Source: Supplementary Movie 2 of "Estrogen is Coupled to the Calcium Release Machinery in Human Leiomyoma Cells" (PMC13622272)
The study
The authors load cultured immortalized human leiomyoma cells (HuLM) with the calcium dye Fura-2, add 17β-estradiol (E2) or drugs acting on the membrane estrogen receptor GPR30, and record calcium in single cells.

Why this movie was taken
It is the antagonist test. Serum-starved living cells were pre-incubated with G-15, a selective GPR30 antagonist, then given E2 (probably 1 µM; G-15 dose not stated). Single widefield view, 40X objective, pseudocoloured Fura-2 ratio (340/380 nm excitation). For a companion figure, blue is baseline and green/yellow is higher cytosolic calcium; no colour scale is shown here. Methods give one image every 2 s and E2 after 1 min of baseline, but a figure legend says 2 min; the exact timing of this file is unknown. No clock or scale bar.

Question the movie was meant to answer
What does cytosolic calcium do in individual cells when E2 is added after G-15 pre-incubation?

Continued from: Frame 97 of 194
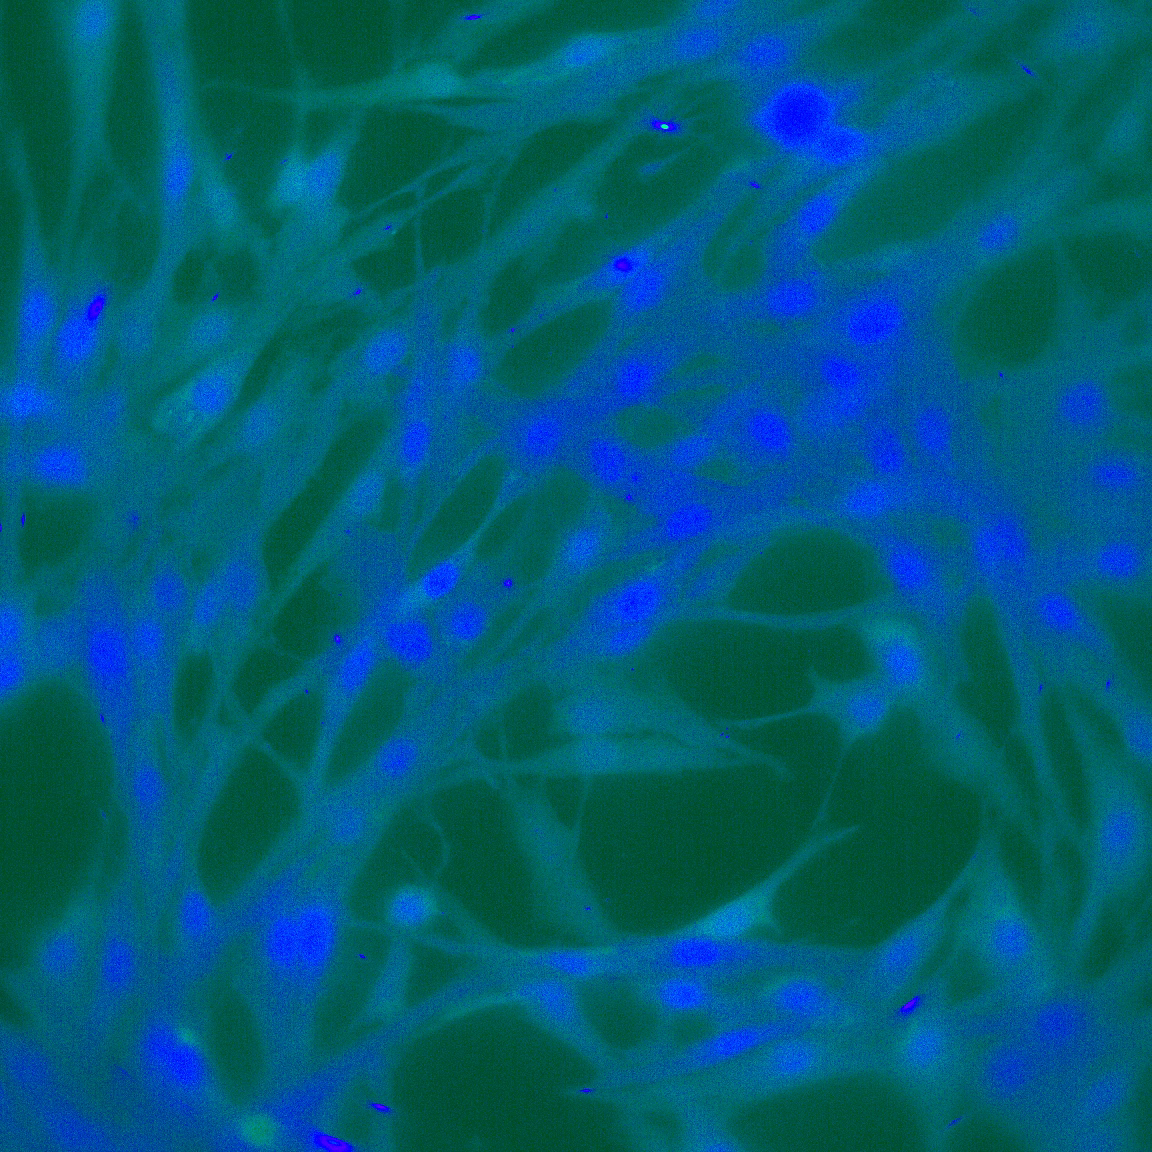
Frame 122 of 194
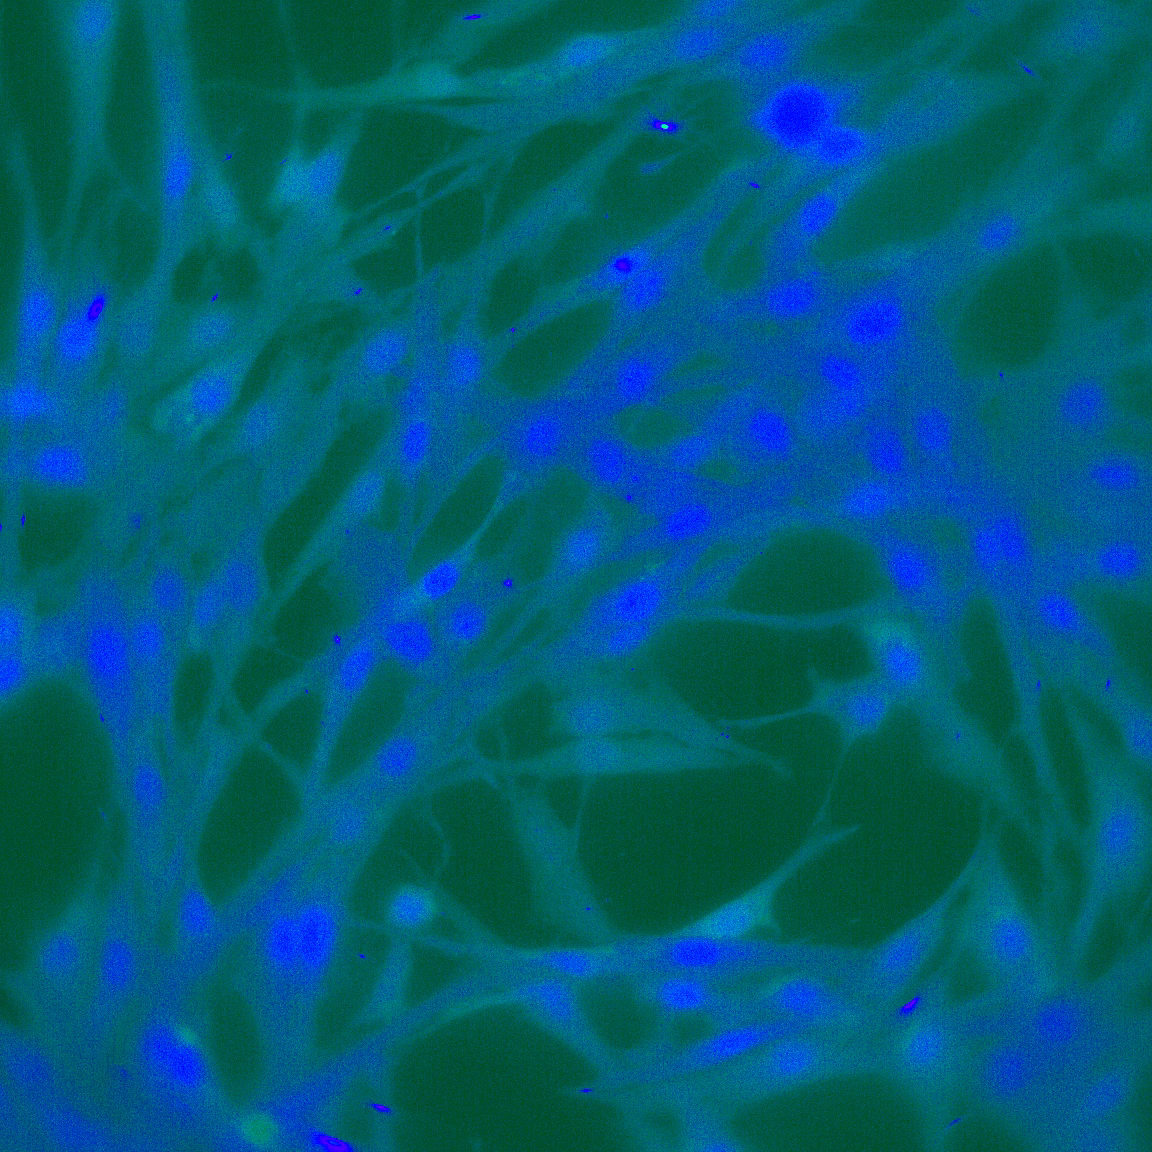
The fibroid cells stay mostly at rest, and one remains mildly active: the elongated cell along the lower edge holds a raised ratio, at roughly half its peak, through most of this interval and has lost only a little by frame 122. A shoulder lasting about 50 s suggests that calcium entry or low-level release balances the pumps for a time, as store-operated entry can do in other smooth muscle after a store has partly emptied. That is a guess, because Fura-2 ratio alone does not show the source. No other cell fires and no wave crosses the bundles.

At about 242 s, under the same timing assumptions, estradiol would have been present for roughly 2 to 3 min. A single cell with a plateau leaves little room for a slow response across the population, and remains consistent with G-15 blocking GPR30 without proving it. Nor is there any sign that the antagonist is gradually overloading the cells with calcium. The slightly higher ratio beside some nuclei has barely changed since the start, which further favours dye held in organelles or another fixed local difference. The lower-right cell has not fired again, so its pulse still looks isolated.

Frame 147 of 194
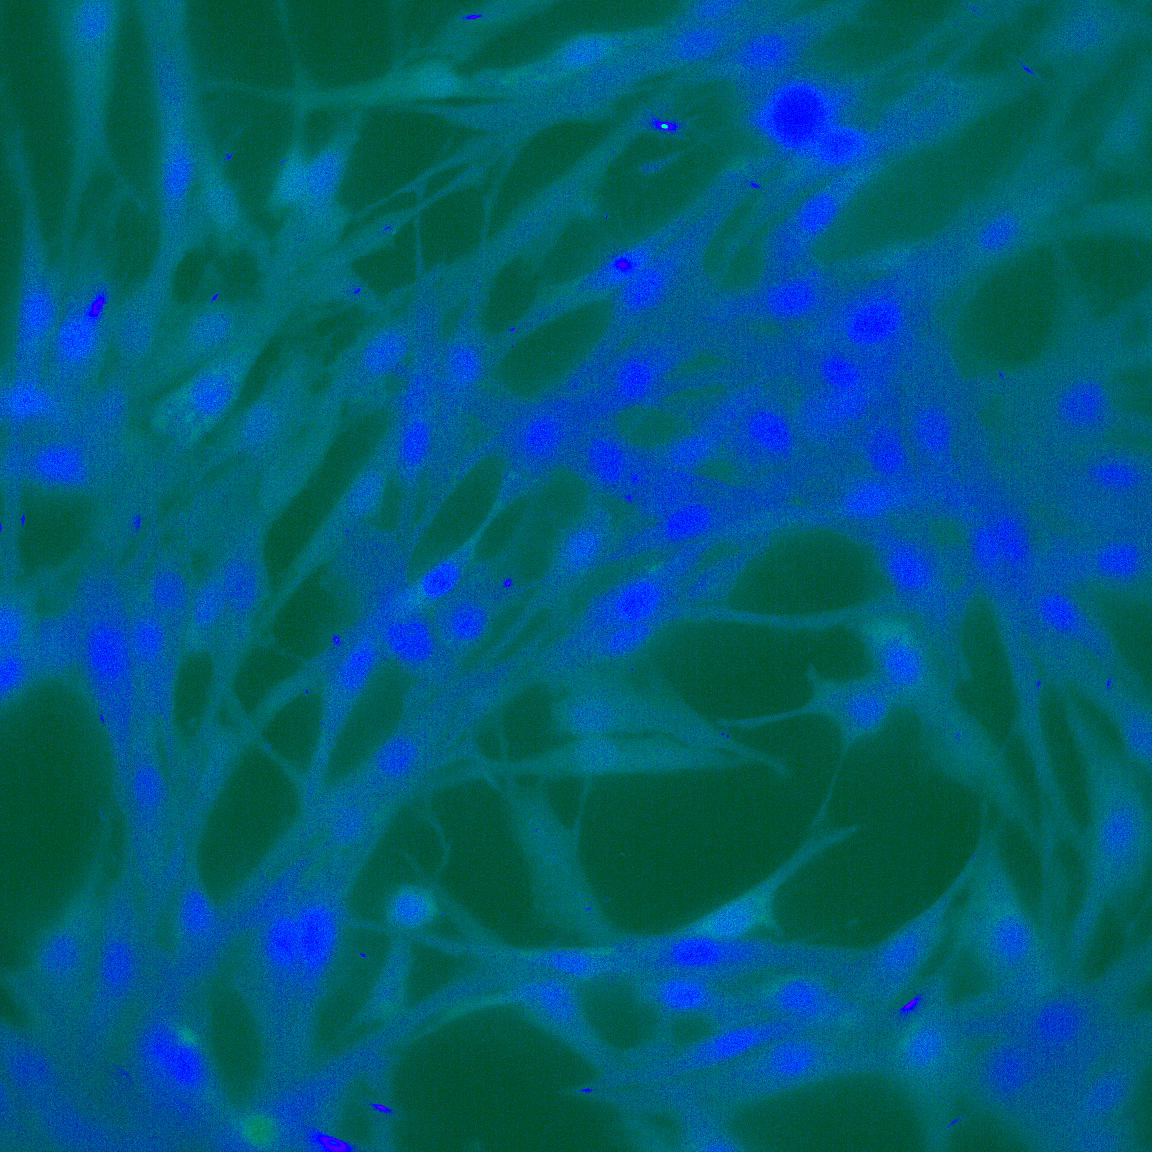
The last slow riser among the fibroid cells returns to rest: the elongated cell along the lower edge loses its remaining elevation by about frame 140, and the low patch over its nucleus is distinct again. Its whole rise and fall took about 3 min if images are 2 s apart, so pumps eventually overtook whatever entry or release was sustaining it. Most other cells hold a low, steady ratio. One faint exception is a spindle cell beside an elongated gap, left of centre, whose ratio climbs from about frame 128 to only about a seventh of the lower-right cell's earlier pulse. The change is confined to one cell-shaped strip, so it may be a weak calcium rise, but it is near the limit of what the display can show. At about 292 s, estradiol would have been present for roughly 3 to 4 min under the same timing assumptions, and there is still no shared response.

The cells also keep their shape, and the thin processes spanning the gaps neither shorten nor pull away. In smooth muscle, a large calcium rise can drive contraction through calmodulin and myosin light-chain kinase, so the absence of retraction agrees with the low ratio. It is weak support, because cultured fibroid cells may contract little even when calcium rises.

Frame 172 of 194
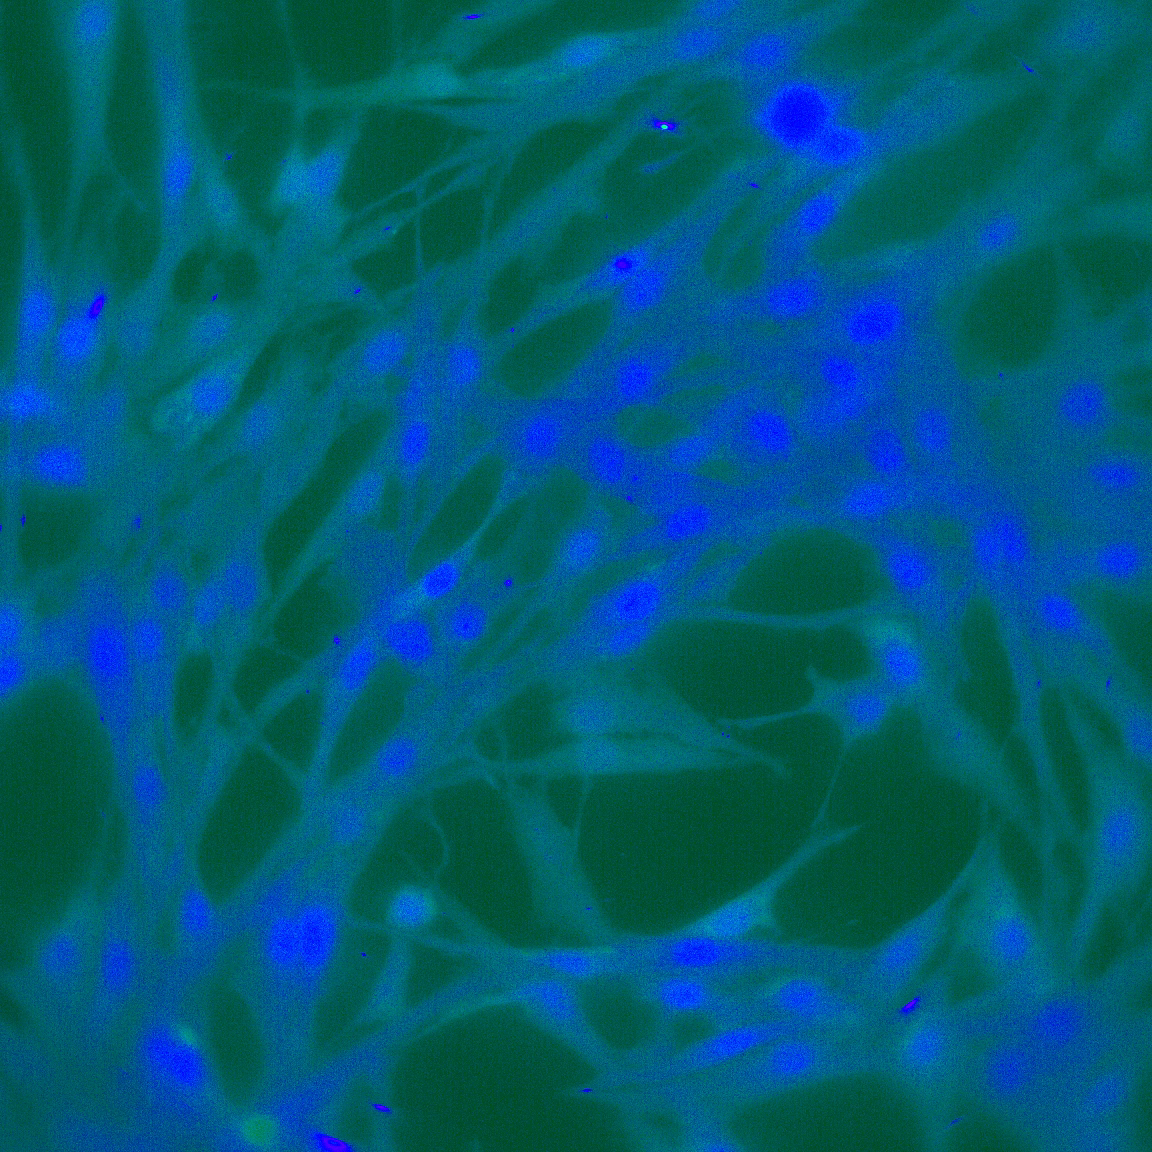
The fibroid cells remain largely at rest: no cell fires a pulse, and the faint rise in the spindle cell left of centre fades by about frame 170. The lower-right cell that pulsed earlier keeps its low patch over the nucleus. At about 342 s, under the same timing assumptions, estradiol would have been present for roughly 4 to 5 min, so most cells show neither an early spike nor a late plateau.

The one conspicuous change is in the extreme lower-left corner, where the ratio seems to rise over several cells and hide their nuclei. It is probably not a calcium wave. The patch creeps in from the edge across cell boundaries over tens of seconds, and the signal there drops toward the cell-free background, whereas true rises in other cells did not dim the cell this way. Something out of focus drifting over the cells is likelier, though a slow calcium rise beneath it cannot be excluded.

The quiet covers only cytosolic calcium. In other cells estradiol can also change cAMP or activate ERK and PI3K, and ERα acts on transcription over hours, none of which Fura-2 would report directly. The cells may therefore still be sensing the hormone, while the calcium branch stays quiet, as expected if G-15 holds GPR30 inactive.

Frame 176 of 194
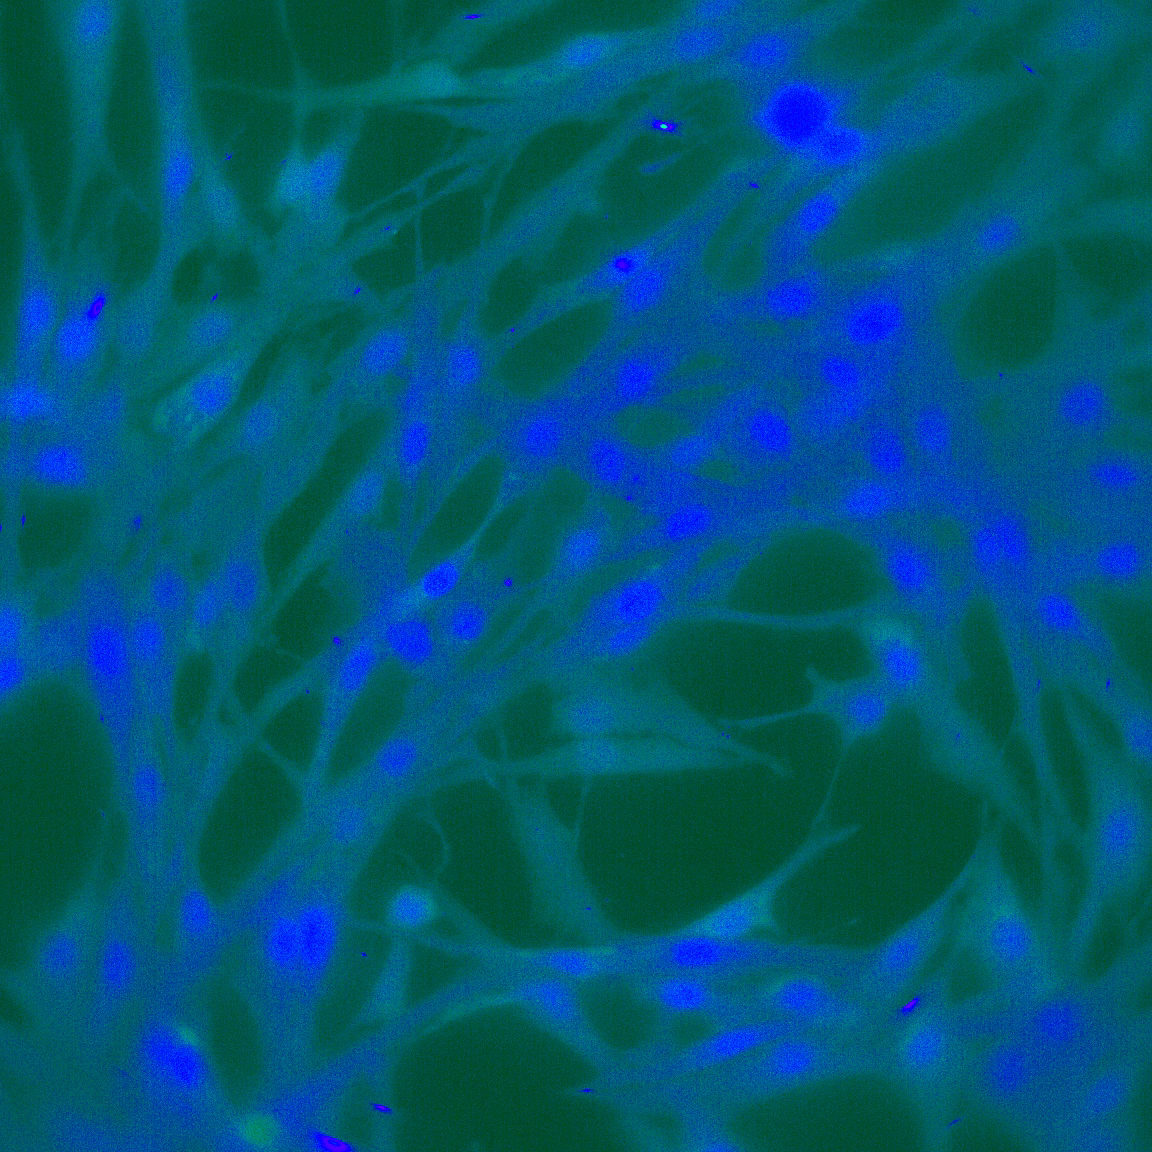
The fibroid cells stay at rest, but their surroundings are probably disturbed. From frame 175 (about 348 s if images are 2 s apart) the ratio and brightness step down across the whole field and stay down through frame 176, in cells and cell-free gaps together, with the largest change in the dense sheet at the upper right. Cells would not change in the same frame as empty medium, so something in the bath or light path is likelier, such as liquid or a pipette being moved. This is not calcium being cleared. If a second solution is being added here, the file does not say which.

No cell fires through the step. Low-ratio nuclei in the dense sheet keep their contrast with the cytoplasm around them, so resting calcium itself has probably not moved. Smooth muscle cells in contact can often pass calcium signals through gap junctions or released ATP, and one firing cell here might have recruited its neighbours, but none starts such a signal. The quiet still fits G-15 holding GPR30 inactive, although any calcium change from here on could also be a reaction to the disturbance.

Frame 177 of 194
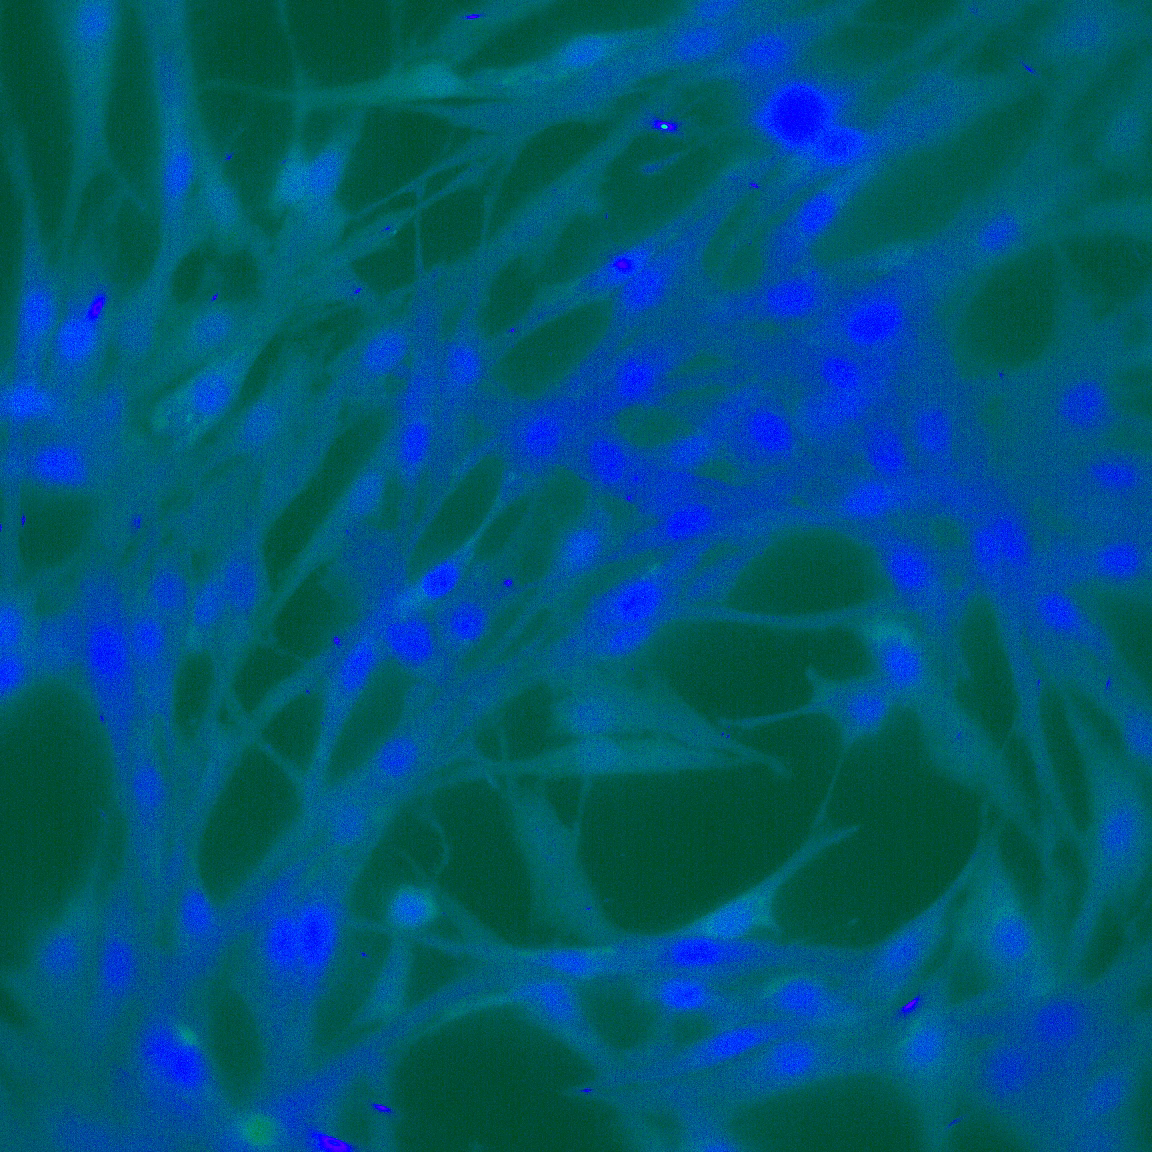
The fibroid cells show no calcium release of their own across this single step, about 2 s if the stated rate applies. The ratio falls a little further over the whole field, in cell-free gaps as well as in cells, which continues the disturbance that began at frame 175. A real fall in cytosolic calcium would require every cell to pump harder in the same instant and could not change the empty gaps. Nuclei stay low, and the small higher-ratio spot beside one nucleus in the bundles at the lower left keeps its place, so relations within cells are preserved.

At about 352 s, under the same timing assumptions, there is still no estradiol-linked rise, as expected if G-15 holds GPR30 inactive. The disturbance makes this a poor moment to judge small changes, and so short an interval could miss the slow start of a release.

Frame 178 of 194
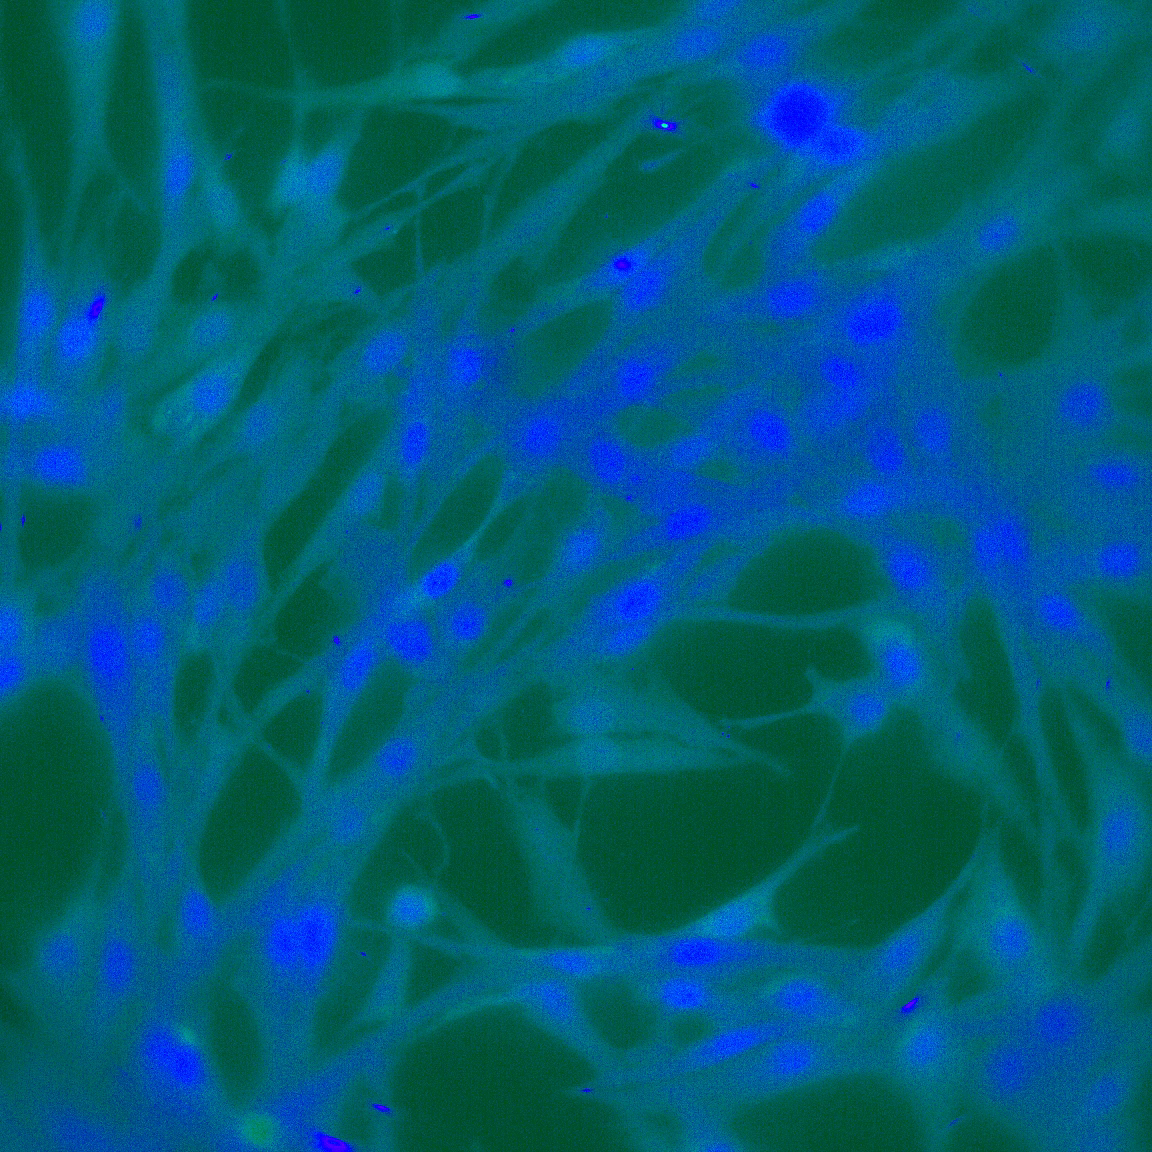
The fibroid cells show no identifiable calcium release as the disturbance ends. Within one frame, about 2 s if the stated rate applies, the ratio rebounds over the whole field and overshoots slightly, in cell-free gaps as well as cells, much like the one-frame jump at frame 31. A shared calcium response would leave the gaps unchanged or only dimly lit by neighbouring cells, and would fill the nuclei, as the earlier pulse in the lower-right cell did. Here the nuclei keep their low contrast, so liquid moving over the cells is the better reading. The high-ratio patch over the lower-left corner shifts abruptly in the same frame, which supports the view that it is floating material and not a calcium wave. A dark smudge also appears beside a nucleus at the left edge of the dense upper-right sheet, probably something carried in by the same movement.

Two similar disturbances, at about 60 s and 348 to 354 s, suggest two manipulations of the bath. The first fits estradiol on the 1 min schedule; the second is unexplained. A reaction to it could still be starting, but none is visible yet, and the calcium branch remains quiet, as expected if G-15 holds GPR30 inactive.

